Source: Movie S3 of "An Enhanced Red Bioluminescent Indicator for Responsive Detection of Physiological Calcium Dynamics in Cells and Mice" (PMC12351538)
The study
The authors engineer eBRIC, a red bioluminescent calcium indicator derived from an earlier sensor, BRIC, and test it in protein assays, cultured cells, neurons and live mice. It needs no excitation light; it emits when supplied with a luciferin and is brighter when calcium is higher.

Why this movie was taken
To test the indicator in an awake, head-fixed BALB/cJ mouse. AAV-hSyn-eBRIC was injected on both sides into the basolateral amygdala (BLA) 3 weeks earlier; the water-soluble luciferin sDTZ was given by tail vein before imaging. The protocol has 13 footshocks (0.8 mA, 1 s each, 40 s intervals). Imaging was in a dark box with an EMCCD camera, 100 ms exposures without gaps (10 Hz). Right: pseudocoloured bioluminescence with a yellow outline of the mouse. Left: plot of mean intensity; the horizontal axis, to about 5,200, is unlabelled but probably image number. A title appears in some frames. No clock or scale bar is visible in the frames supplied; playback speed is not stated.

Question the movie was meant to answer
Does bioluminescence from the head of the mouse change over the series of footshocks, and if so, how and where?

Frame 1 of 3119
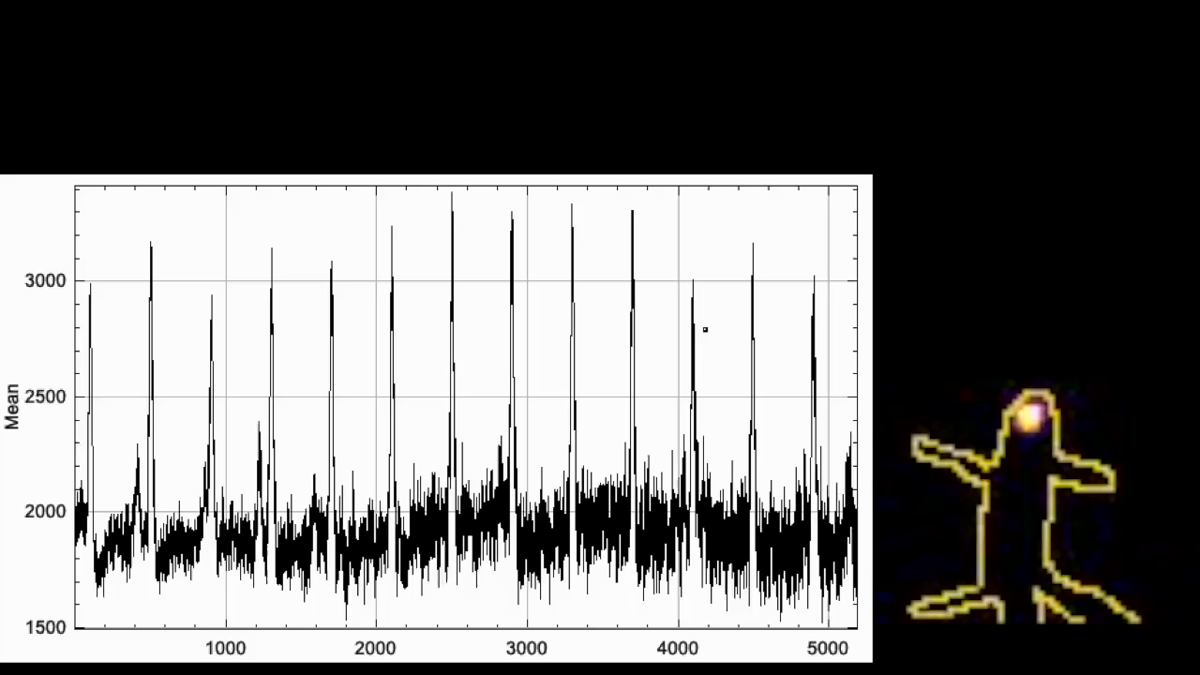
Neurons of the basolateral amygdala carry the sensor here: hSyn restricts eBRIC expression to neurons, and the AAV was placed in the BLA on both sides. In other work, principal cells and interneurons there receive nociceptive and arousal input through thalamus, cortex and neuromodulatory fibres; firing opens voltage-gated calcium channels, and NMDA receptors add to the calcium entry. Calcium binding makes eBRIC brighter as it oxidises DTZ, which esterases are expected to free from the caged sDTZ (PMC11744661), so light depends on both neuronal calcium and luciferin supply through the blood. The shocks test whether aversive input recruits this population strongly enough to be read through skull and scalp.

The labelled neurons are already emitting, since light comes only from the head and the body outline stays dark. This probably reflects resting calcium plus the sensor's calcium-independent output. The two amygdalae merge into one patch, as expected when tissue scatters light from deep sources, so sides and cells cannot be separated.

The plot already shows the full recording: 13 brief peaks of about 2,900–3,400 over a baseline near 1,900, roughly 400 images apart, or 40 s at 10 Hz, matching the shock schedule. The baseline stays level, but its jitter about doubles from the first to the last interval. Fading light rescaled to a constant level would look like this, so the flat baseline does not prove a steady luciferin supply. Shock-evoked movement remains an alternative contributor to the peaks.

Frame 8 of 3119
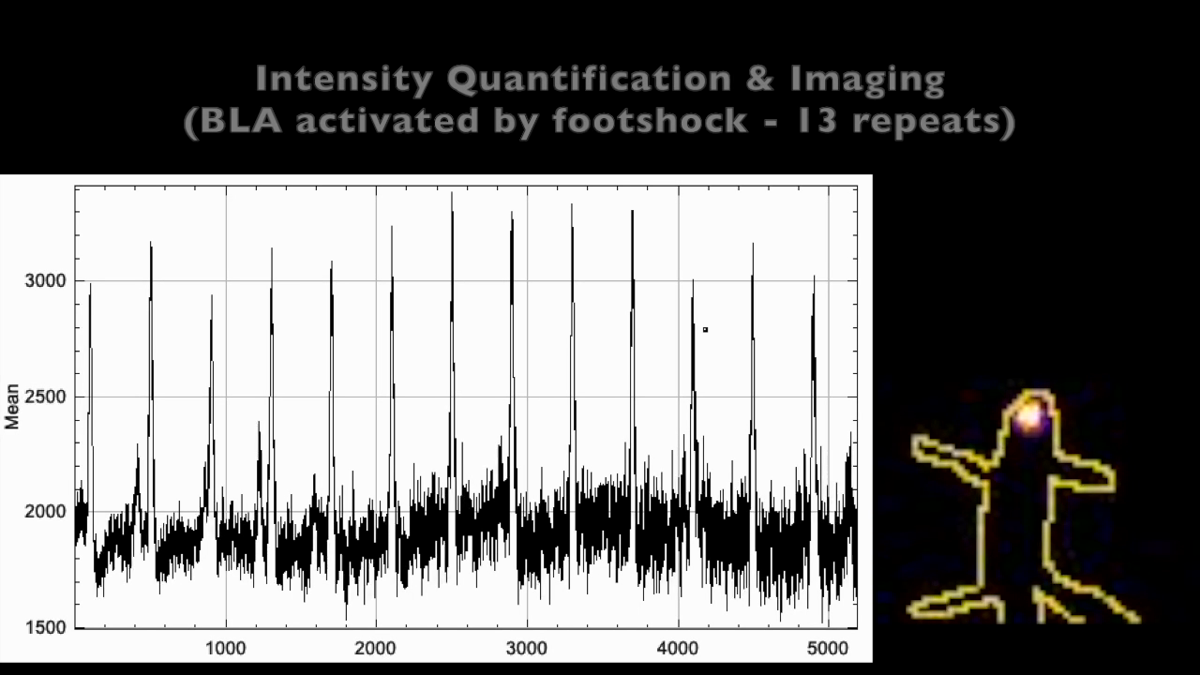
The amygdala neurons appear still to be at their resting, pre-shock level. If the movie spreads about 5,200 images over its 3,119 frames, this moment is only around image 13, well before the first peak near image 100. The emission stays confined to the head. Its bright core looks slightly rearranged, but without a sustained rise or spread that would indicate a population calcium response.

That rearrangement is probably mostly photon noise: few red photons from these deep neurons escape the head in a 100 ms exposure, and the plotted baseline itself jitters by roughly 100–200 units. Small real fluctuations in spontaneous firing could be hidden within it. The patchy texture of the glow should therefore not be read as a left–right difference, since tissue scattering would smooth any real pattern from such deep sources.

The title's "BLA activated by footshock" is the authors' interpretation; this interval supplies only the resting reference for testing it.

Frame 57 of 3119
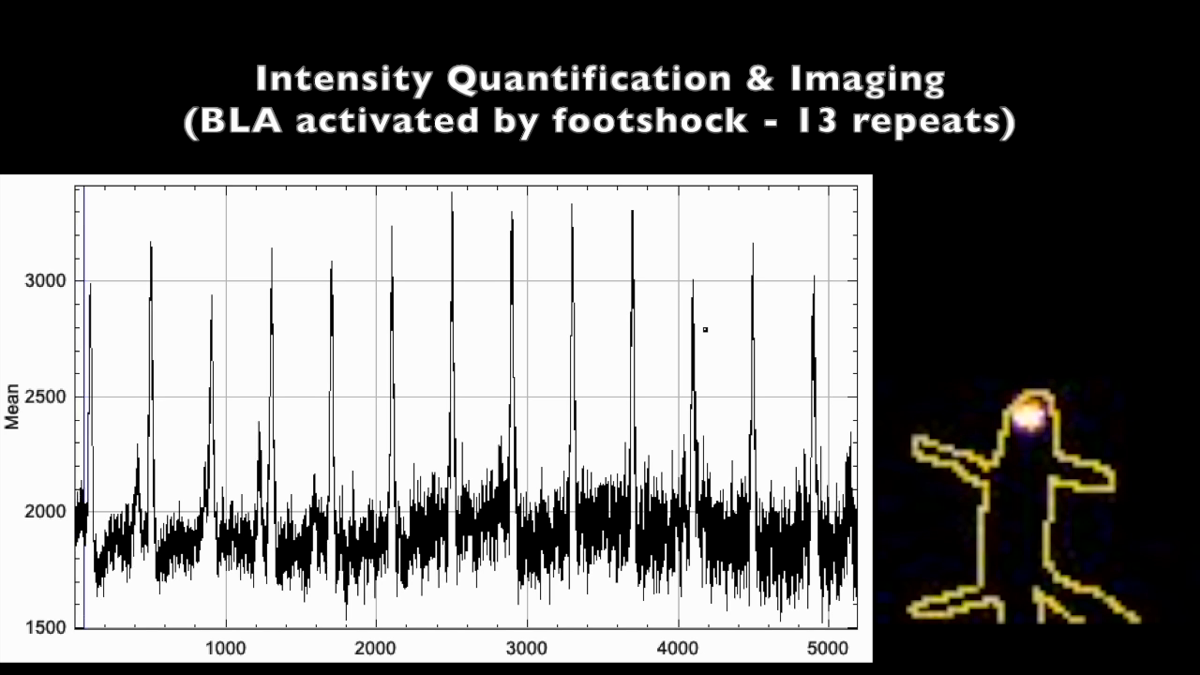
The amygdala neurons are just starting their first shock-evoked calcium response. The head glow flickers around one level for about 9 s, then within about a second becomes clearly broader and brighter, the first change here that exceeds the flicker. Aversive input would produce such a step by making many BLA neurons fire together, with calcium entering through voltage-gated channels and NMDA receptors.

A position line has now appeared on the plot at roughly image 60, on the baseline near 1,950. By frame count the mouse image is near image 94, on the rising side of the first peak at about 100, so the line trails the mouse image by a few seconds.

The light before this rise is steady or drifts slightly down, which implies that luciferin has already reached the neurons and is being oxidised at a fairly constant rate over these seconds. An abrupt rise is therefore hard to attribute to luciferin still arriving. No marker shows when the shock was given, so its delay to the response cannot be measured, and movement at the shock could add to the rise.

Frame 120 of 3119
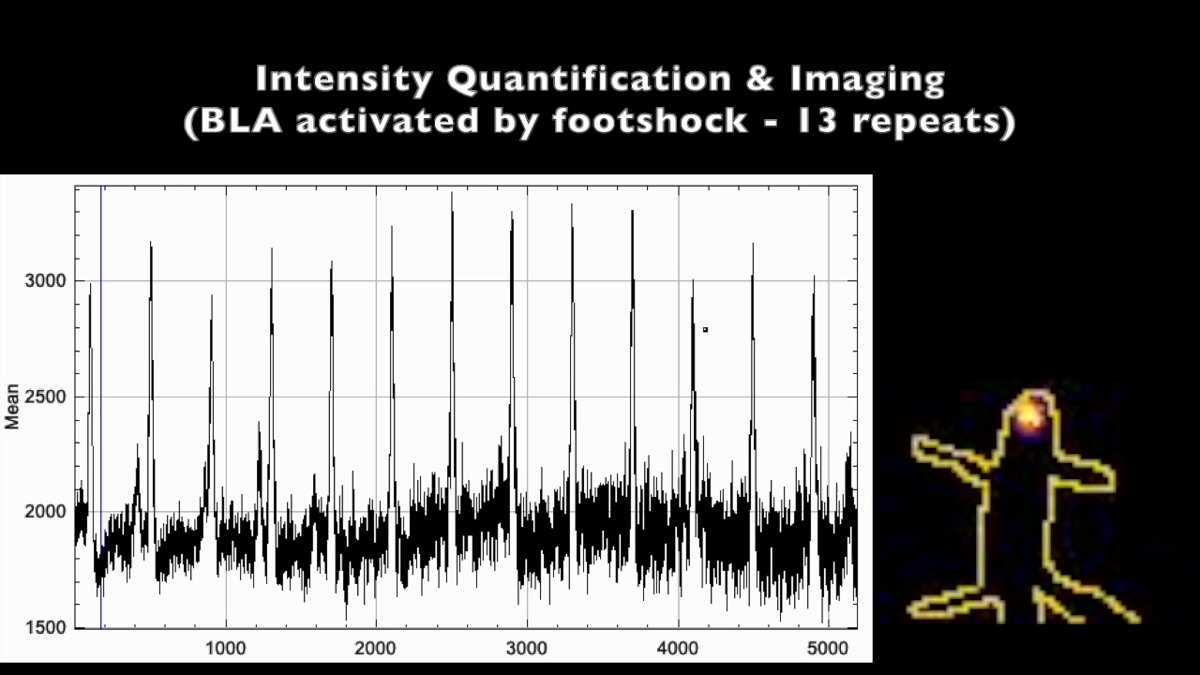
The amygdala neurons have very probably finished their first shock-evoked calcium response and are back near, or slightly below, rest. The head glow peaked around frame 61 and was small and dim again by about frame 79, after which it only flickered. The line has moved from about 60 to 170, or 1.7 images per movie frame.

The response lasts about 3 s at half its height, fitting brief synchronous firing followed by calcium pumping and buffering, and dissociation from eBRIC. Luciferin supply would hardly reverse so fast. Light remains head-confined, but movement is not excluded.

The trace then dips to about 1,750, below the earlier 1,950, and recovers slowly. Interneuron inhibition or afterhyperpolarisation might lower calcium; local luciferin depletion or altered blood absorption could look similar.

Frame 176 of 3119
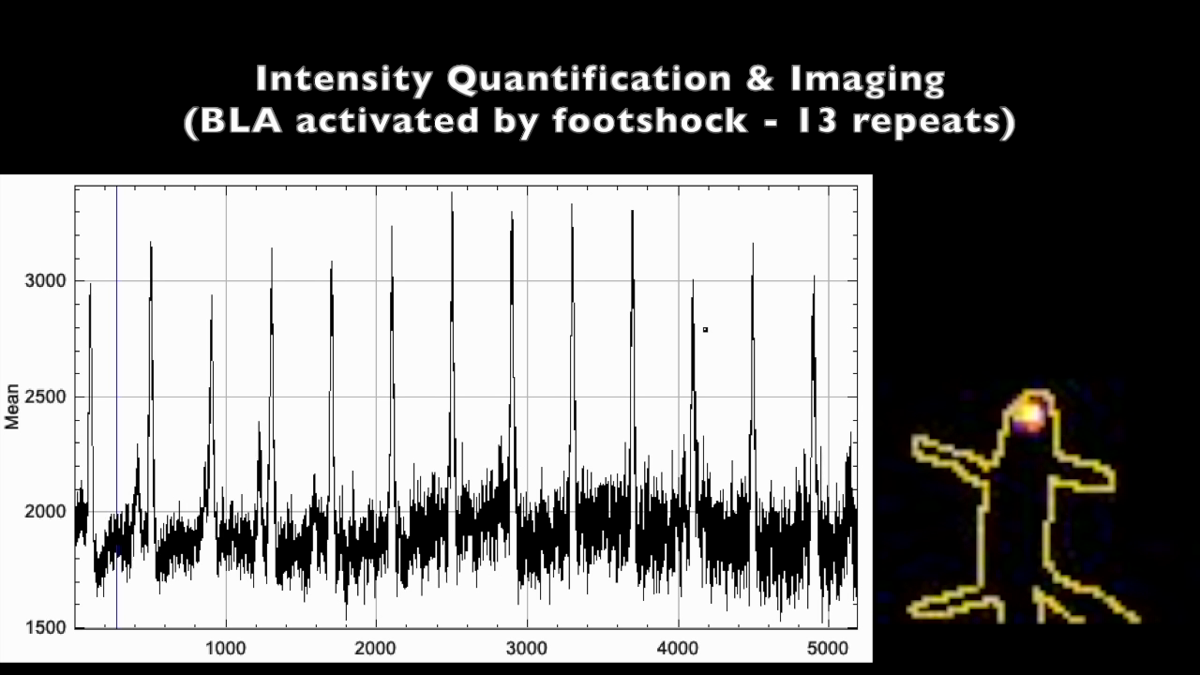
The amygdala neurons are between shocks and no new evoked response appears. Their emission stays confined to the head and flickers from frame to frame without a sustained rise or spread. The line moves from about 170 to 275, probably some 10 s at 10 Hz, along a stretch where the trace climbs from roughly 1,750 to 1,850–1,900. That shift is no larger than the jitter, so it shows in the trace but cannot be made out in single head images.

This recovery is far slower than the fall from the peak. Slow afterhyperpolarisation or lingering inhibition that wears off could allow calcium to creep back up. Blood-borne luciferin replacing what the bright response consumed, or blood absorption returning to normal, fits equally well. Similar dips follow several later peaks and also recover, so the cause is reversible.

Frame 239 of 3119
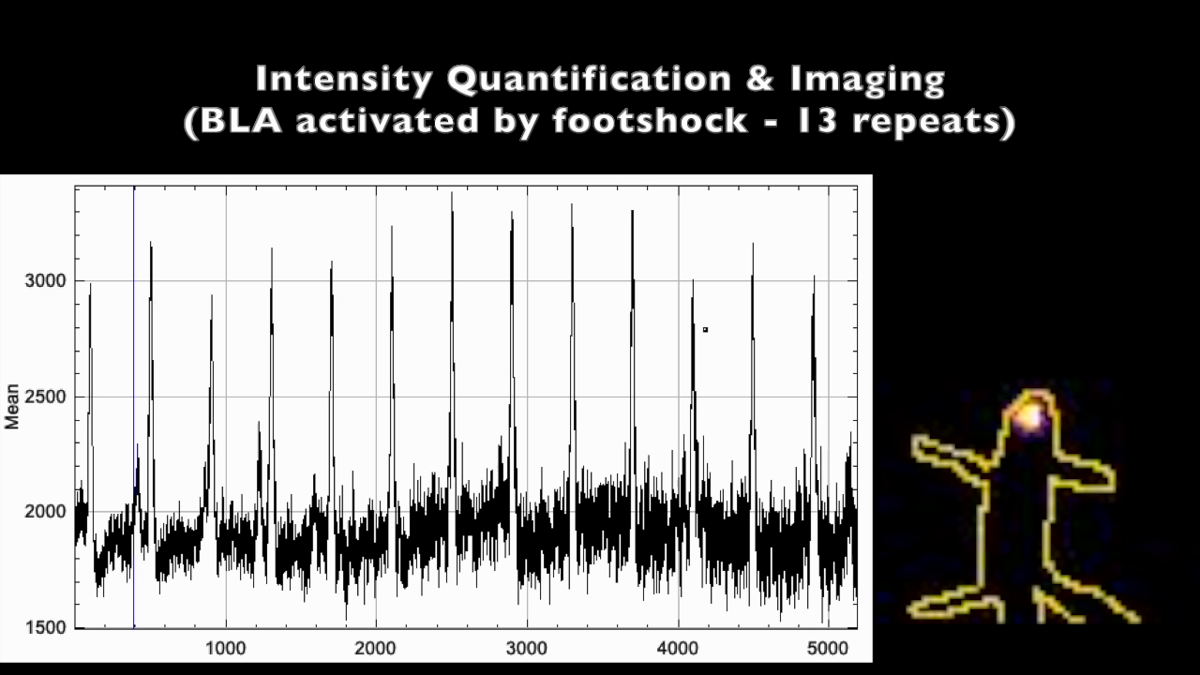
The amygdala neurons are still between shocks, and their baseline has recovered: the line moves from about 275 to 390, for most of this along a stretch near 1,850–1,900, while head emission flickers. The post-shock depression, whatever its cause, has therefore mostly worn off within about 30 s, before the second large peak near 500.

A smaller rise is now beginning. The trace climbs from about image 370 to 2,300 near 410, roughly 9 s before the large peak, and by frame count the mouse image is already on this slope. The compact, bright core in the current head image fits its start, although one image of this brightness is still within flicker. With shocks 40 s apart, the rise is too early to be the next shock response. Spontaneous BLA firing during arousal is a plausible source, and so is struggling, through altered blood flow or slight head motion. Anticipation is possible, but no warning cue is described, only one shock has gone before, and similar early rises do not clearly precede every peak.

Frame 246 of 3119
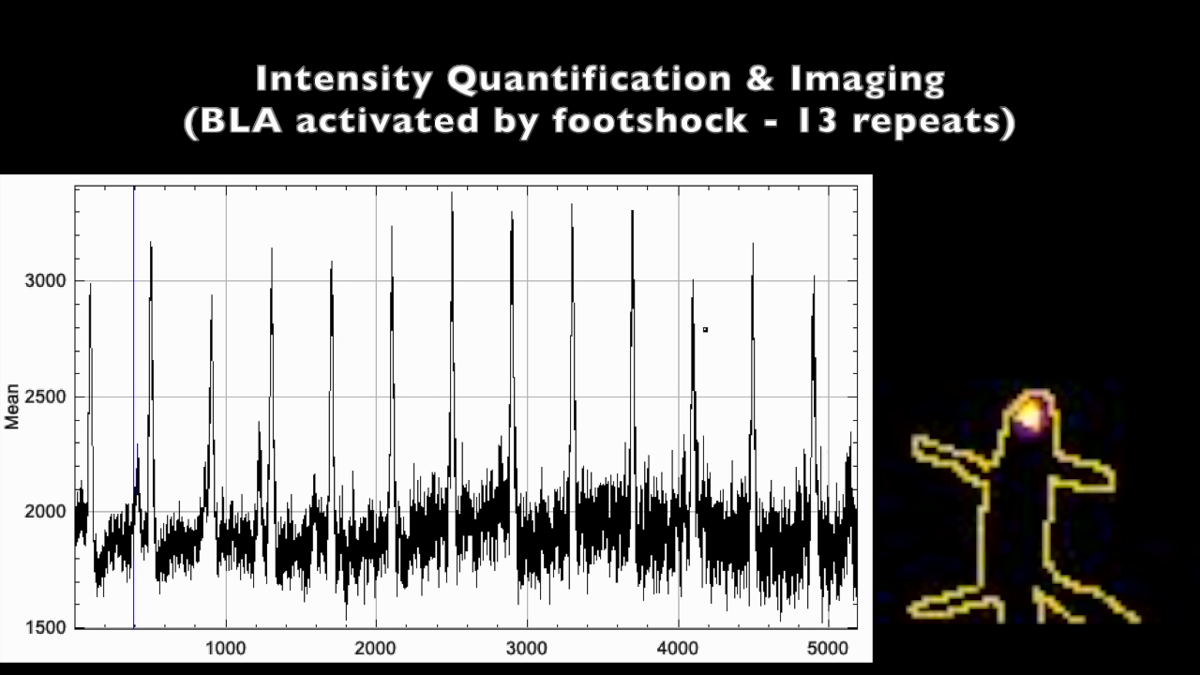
The amygdala neurons are very probably giving a small, unscheduled calcium response. Their emission has been modestly stronger than the resting average in successive images, by roughly 8%, rather than in one bright flicker, and it stays confined to the head with a compact bright core. At 1.7 images per movie frame this interval covers only about 12 images, just over a second.

By frame count the mouse image is near image 410, on the small rise to about 2,300; the position line, near 390, lags a second or two behind. The rise is a modest gain of about 20% over baseline in the trace, against 60–70% for the next large peak. A weak or partial recruitment of neurons would produce it, as in spontaneous arousal about 9 s before the next shock is due; struggling, through head motion or blood flow, could also contribute. The shifting texture of the core says nothing about which amygdala is more active.

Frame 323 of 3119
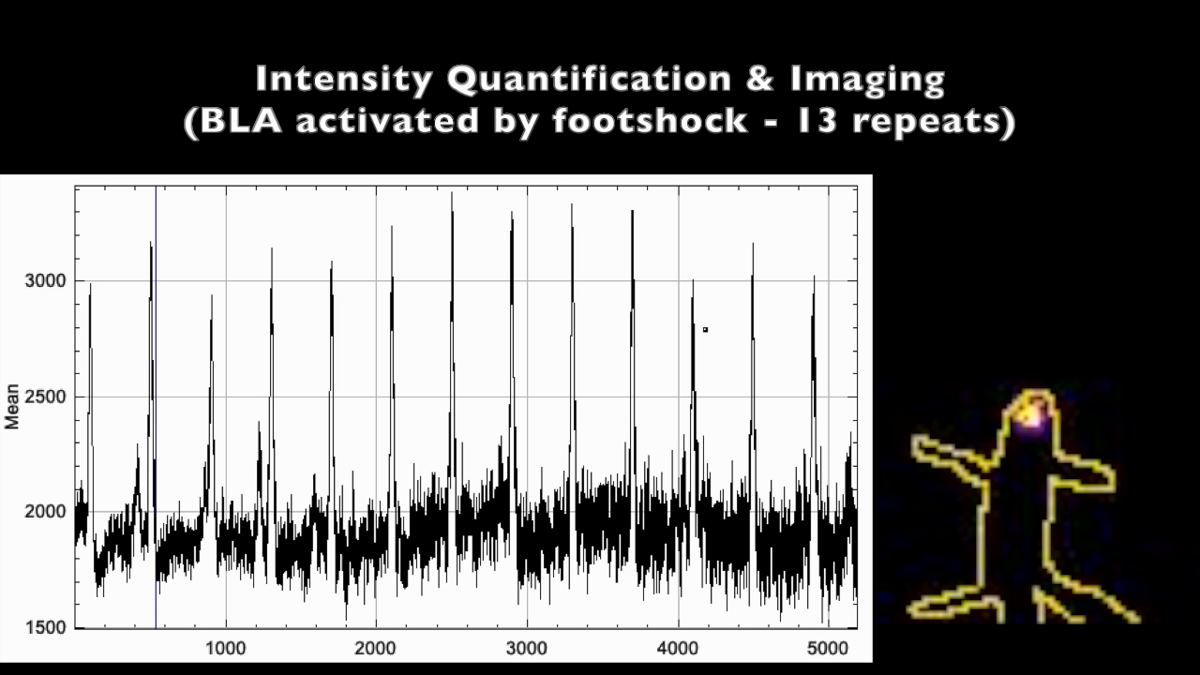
The amygdala neurons have very probably given their second shock-evoked calcium response and are already back at rest. The smaller rise near 410 first ends: the head glow stays modestly brighter for a few seconds, then returns to its resting level several seconds before the shock response, so it is a separate event rather than its onset. The glow then becomes fuller and more intense as the position line reaches the peak near 500, and shrinks and dims by the current frame, where the line stands at about 540, past the fall. The response lasts about 3 s at half height, again fitting a burst of synchronous firing and calcium entry, followed by calcium clearance and release from eBRIC.

This response reaches about 3,170 from a baseline near 1,850–1,900, roughly 70%, against about 50% for the first. The population therefore shows no habituation yet, and luciferin is not limiting the peak. Stronger recruitment, perhaps through sensitised arousal, is possible, but two responses cannot establish a trend.

The glow stays within the head, although shock-evoked movement or blood-flow change could still contribute. The trace again drops, to about 1,750–1,800, so a post-response depression has now followed both shocks.

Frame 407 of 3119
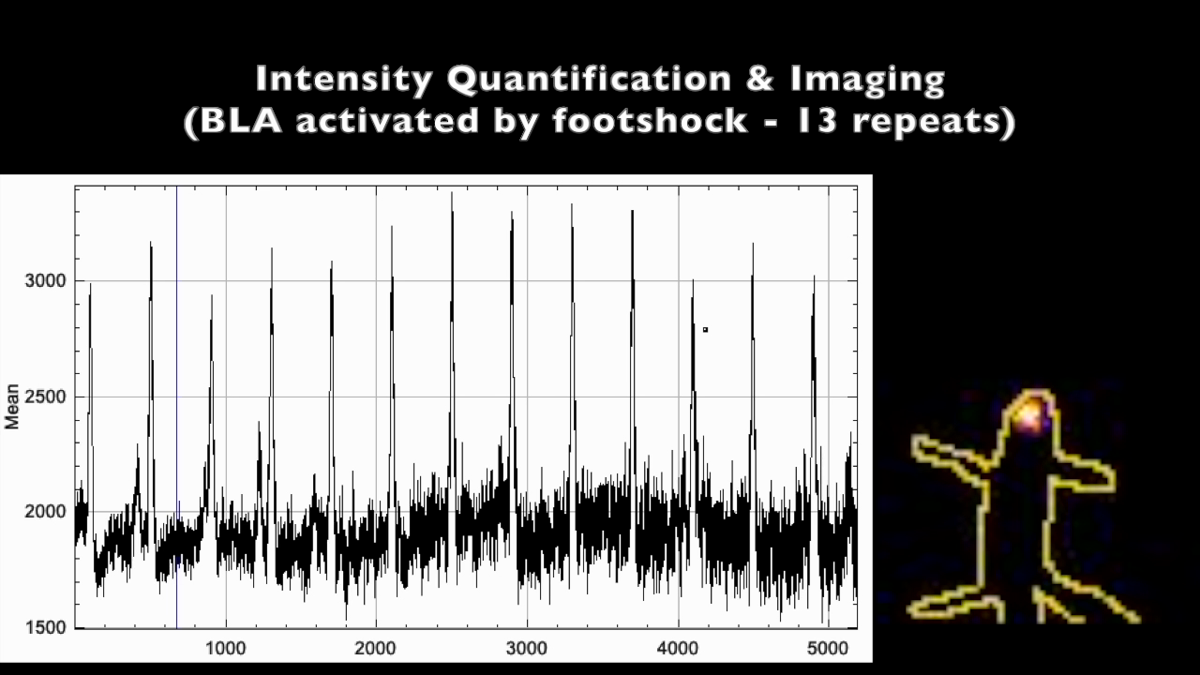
The amygdala neurons are between the second and third shocks, and no new evoked calcium response appears. The head glow varies in shape and brightness without a sustained rise, while the position line moves from about 540 to 675, some 13 s at 10 Hz. Along this stretch the trace climbs gently from about 1,750–1,800 to 1,850–1,900, repeating the slow recovery seen after the first shock.

The two recoveries help to weigh the causes. The second response was larger, yet baseline fell only about 130 units below its pre-shock level, against roughly 200 after the first. If the peaks' own luciferin consumption set the dip, the larger response should have left the deeper one, so simple local depletion looks less likely. Inhibition or afterhyperpolarisation that returns calcium to a similar floor fits better, though altered blood absorption remains possible and two cycles are few.

Baseline has not regained the initial 1,950–2,000, perhaps reflecting a changed arousal state or luciferin supply.

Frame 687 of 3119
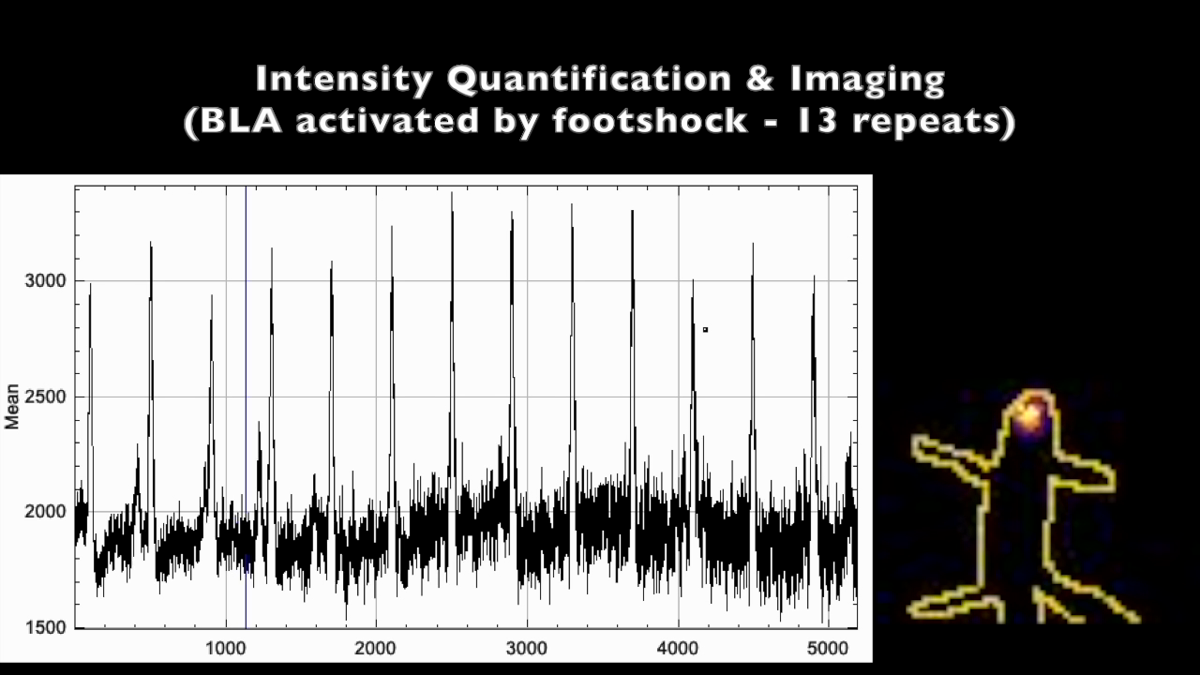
The amygdala neurons have very probably given their third shock-evoked calcium response and returned to rest. The head glow intensifies and fills out as the position line reaches the peak near 900, then is dim again by about 975 and only flickers up to the current position near 1,130. The bright phase is brief and again confined to the head, fitting a synchronous burst followed by calcium clearance.

This response reaches about 2,940 from roughly 1,850–1,900, or 55–60%, between the first two, so the second shock's larger gain did not begin a steady sensitisation. The trace already climbs to about 2,100–2,200 just before the peak; arousal-related firing or struggling could explain this.

Baseline then settles almost at once near 1,850–1,900, so the post-response dip I called repeatable is variable, and the common calcium floor I favoured looks weaker. Inhibition, arousal or blood absorption differing between trials remains possible.

